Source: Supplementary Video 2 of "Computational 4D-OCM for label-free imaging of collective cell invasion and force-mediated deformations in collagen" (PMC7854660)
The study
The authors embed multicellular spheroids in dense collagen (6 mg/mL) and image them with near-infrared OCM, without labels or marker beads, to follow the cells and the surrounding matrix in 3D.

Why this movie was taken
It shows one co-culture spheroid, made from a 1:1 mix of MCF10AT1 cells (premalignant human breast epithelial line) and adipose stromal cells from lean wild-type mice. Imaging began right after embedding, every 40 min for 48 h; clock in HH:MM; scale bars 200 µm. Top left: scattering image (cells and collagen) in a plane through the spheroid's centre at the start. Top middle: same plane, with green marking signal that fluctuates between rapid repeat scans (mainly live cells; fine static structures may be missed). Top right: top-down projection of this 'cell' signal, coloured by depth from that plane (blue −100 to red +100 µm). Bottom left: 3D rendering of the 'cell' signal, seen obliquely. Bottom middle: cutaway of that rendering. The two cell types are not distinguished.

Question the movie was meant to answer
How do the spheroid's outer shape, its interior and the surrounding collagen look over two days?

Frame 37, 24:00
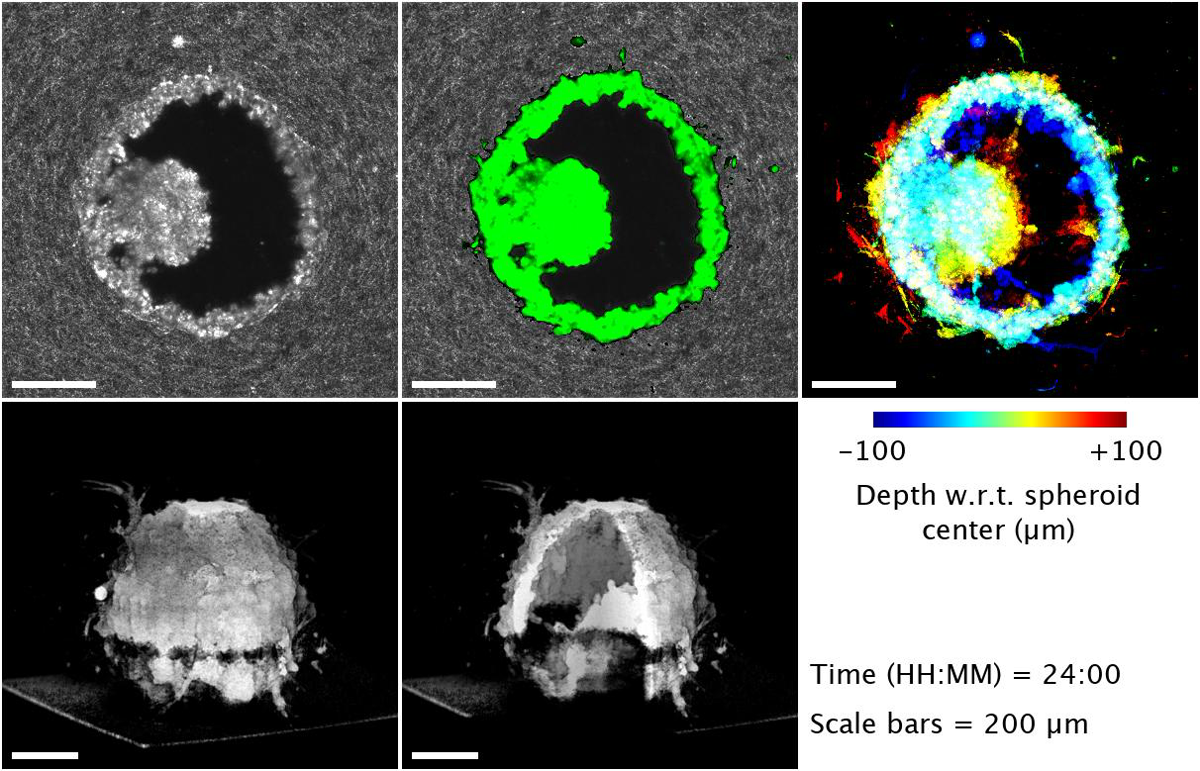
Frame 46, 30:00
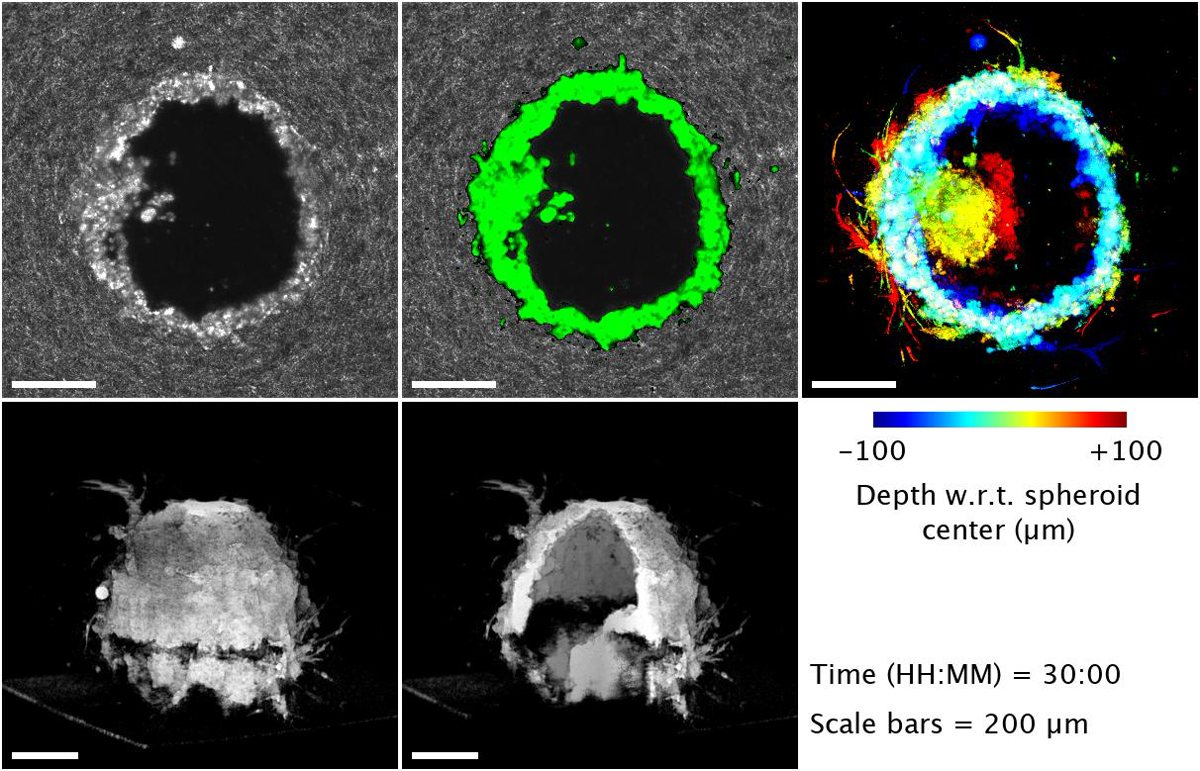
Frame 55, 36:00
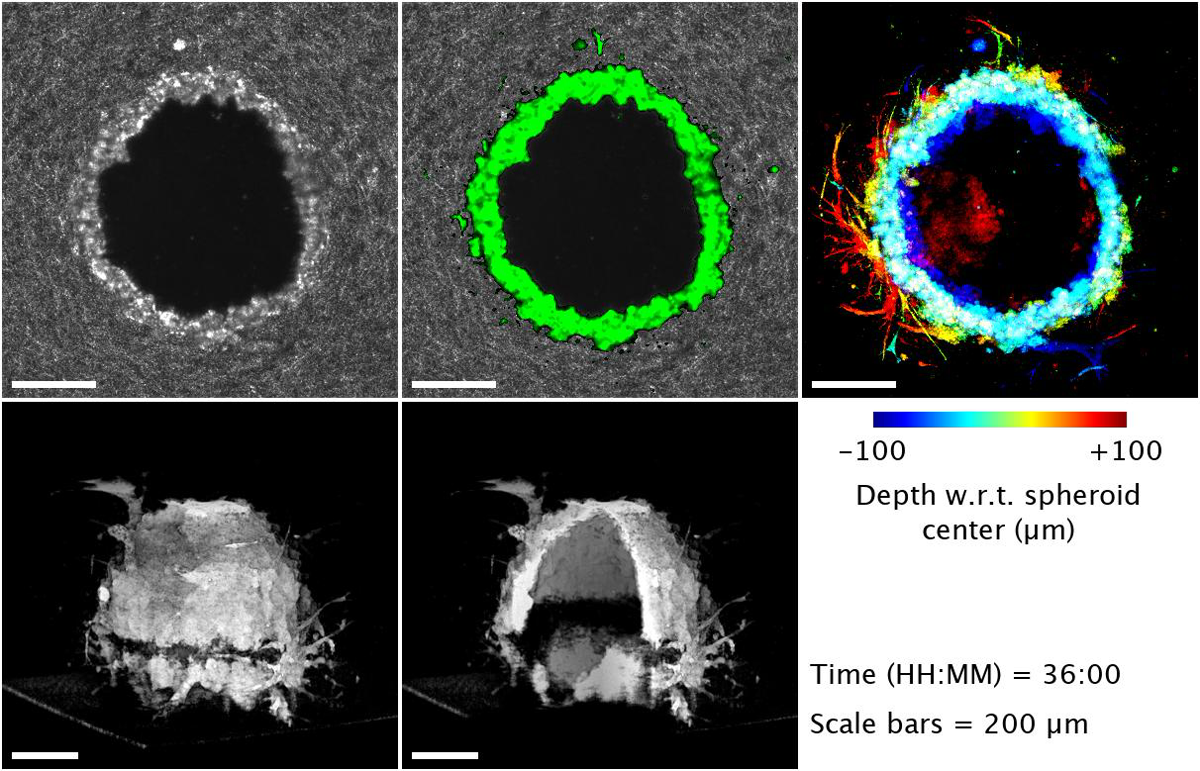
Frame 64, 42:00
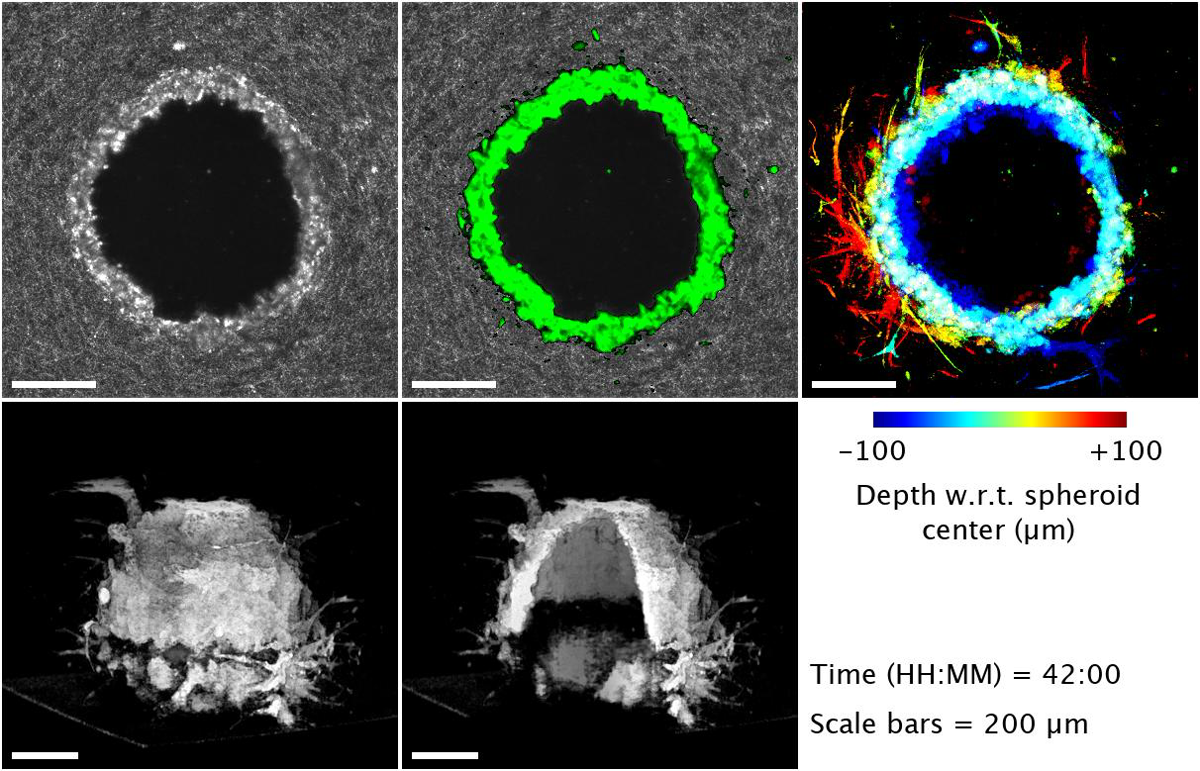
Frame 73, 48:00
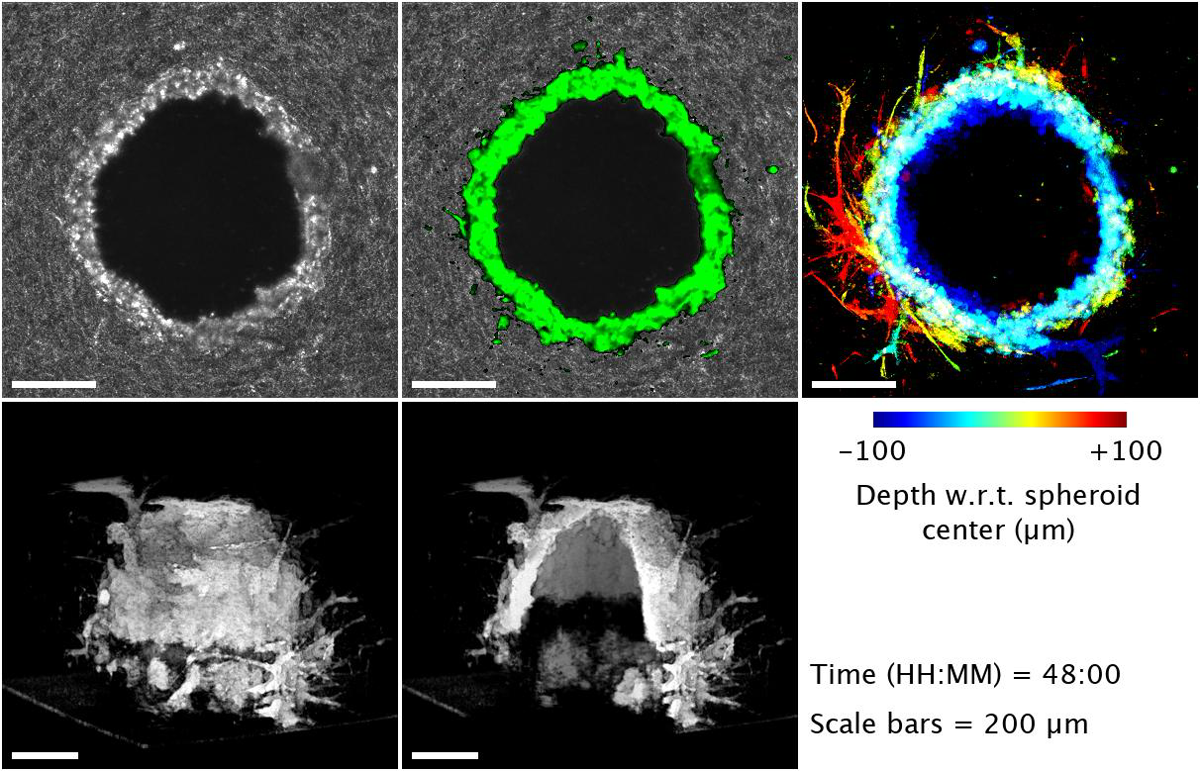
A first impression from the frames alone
The living core leaves the central plane and dwindles beside the most invaded flank. The core recedes from the central plane while still giving live-cell signal. The cutaway then shows a shrinking remnant retreating toward the flank with the densest branching strands. The background predicts no such loss. Inference: core cells may feed the invading strands through the wall, merge with the wall, be pulled by strands, settle, die, or pass beyond optical reach. If the core feeds the strands, an internal reservoir would supply local invasion.

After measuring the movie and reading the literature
Loose inner cell ball moves upward from view
In one of two mixed breast spheroids filmed, a ball of live inner cells was followed as it came away from the shell and left the imaged plane on its far, physically upper side; the authors already describe this, and whether the ball supplies the invading strands beside it is untested.

The tests that would settle where the core goes, a lineage label, a viability dye and a view from the far side, do not exist for this movie. What follows is one spheroid followed to the end, plus one more to 24 h.

The first reader saw a live core leave the central plane and a remnant shrink beside the most invaded flank. The pixels support this. The interior is full of cells until about 6 h, 38% full at 24 h, 4% at 32 h and empty by 36 h. Raw scattering is black there, and a static bead moves only about 9 um in 48 h. While its section shrinks the core stays active and broadly joined to the left wall, shedding a few cells. Its depth colour passes from near to far, and a deep bright mass rises to about 32 h, then falls to about a quarter by 48 h.

The objective looks up from underneath and blue is nearest to it, so the apparent descent is a rise. Settling is unlikely. Retraction or migration of an attached ball fits better, but erosion of its near face would look similar. Detachment and deepening occur in 2 of 2 co-culture movies and in neither stromal-only movie.

That the core feeds the strands is untested. The core sits near 190 degrees, and 86% of early deep strands lie in the same third of the circle. Several results speak against feeding. Strands grew before the core left, hardly grew while it left fastest, and resumed later, when the opposite side grew too. By a rough estimate the visible strands are too small to hold the ball. The deep part of the core also lies nearer the middle than the flank. In the other co-culture the sides do not clearly match, so the match is 1 of 2. A delayed or partial supply remains possible. The rim gains about 18% of the area the interior loses in this plane, so some merging is possible. Far-wall merging, death and fading light at depth cannot be separated for the last stage.

The paper already states that the core detached and migrated along the depth axis until no longer visible, and Fig. 2 shows it. New here are only the flank angle and its timing in one spheroid. Fibroblast-cored mixed spheroids and hollow breast-cancer spheroids are known; the companion paper could not be read. The event is real and already reported; the feeding idea is unproven and the timing weakens it.

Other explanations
These overlap; percentages are for a main role unless stated.
1. Core feeds the strands on its side (about 10%; a minor share cannot be excluded). For: shared flank in 1 of 2 co-cultures, wall contact, strand growth resumes after the core leaves. Against: flank strands already grew at 12-20 h; their slope was 61 um2/h at 22-34 h, when core area fell fastest (-4620 um2/h), then 431 um2/h at 34-44 h; the opposite side also rose, from 1,620 (20-24 h) to 5,698 um2 (44-48 h). Rough estimate: a ball about 240 um wide is about 7 million um3, and strand area in the colour slab grew by only about 10,000 um2. This misses strands outside the slab and thin processes, and a delayed supply would fit.
2. Core merges into or spreads on the wall (about 25% for a substantial share). For: broad contact, rim cell area +14%, whole rim gain equal to about 18% of the mid-plane inner loss. Against: that leaves most of the loss unaccounted for in this plane, and wall thickness on the core side falls from 84 um (33 h) to 75 um (48 h), equal to the other side. The far wall was not measurable.
3. Gravity settling (about 5%): wrong direction for an inverted microscope.
4. Death or near-face erosion (about 15%): shed cells; signal stays active until the section is gone; untested by dye.
5. Optical loss: cannot explain the black mid-plane but may explain part of the deep brightening (less tissue in front) and of the dimming after 32 h. The dark band in the rendering is present at time 0. Outside strands at similar rendered depth stay bright, which weakens but does not exclude it.
6. Loss by region-growing segmentation: the method can drop detached cells, but the panels show an unconnected bead, so they seem not to use that mask (inference).

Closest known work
Nearest: PMC7854660 (source, opened): same movie, same event, already stated. Left as new: only the flank azimuth and timing in 1 spheroid, and the remark that deeper means upward.
PMC11246882 (opened passages): MCF-7 or HT-29 cells surround a fibroblast-rich core in mixed spheroids; makes an ASC core possible here, not shown. No core detachment in passages read.
PMC13684131 (opened passages): fibroblasts gather centrally in epithelial-type mixed spheroids; no emptying in passages read.
PMC8564056 (opened passages): MDA-MB-231 spheroids in collagen are hollow shells of motile cells; single cell type; MCF-10A voids there are attributed to Matrigel. No departing live core in passages read.
PMC10805323, PMC3495770, PMC4116160: search abstracts only, not opened; related co-culture settings.
The companion paper (source reference 31) was not found and may contain more.

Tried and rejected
Stage drift, duplicated frames and brightness loss as causes: rejected. Settling: disfavoured by geometry. Whole-core transfer into the rim or visible strands: not supported by area or timing. Side match as a general rule: failed to repeat clearly. Interior azimuths and depths after about 38 h discarded because the mask then catches mostly inner wall (depth flips to -72 um). Wall thickness before about 33 h includes the core and was not used. A check failed after the scale-bar print; redone in a check. All 40 calls are used, so no further figure, paper or measurement could be added at this check.

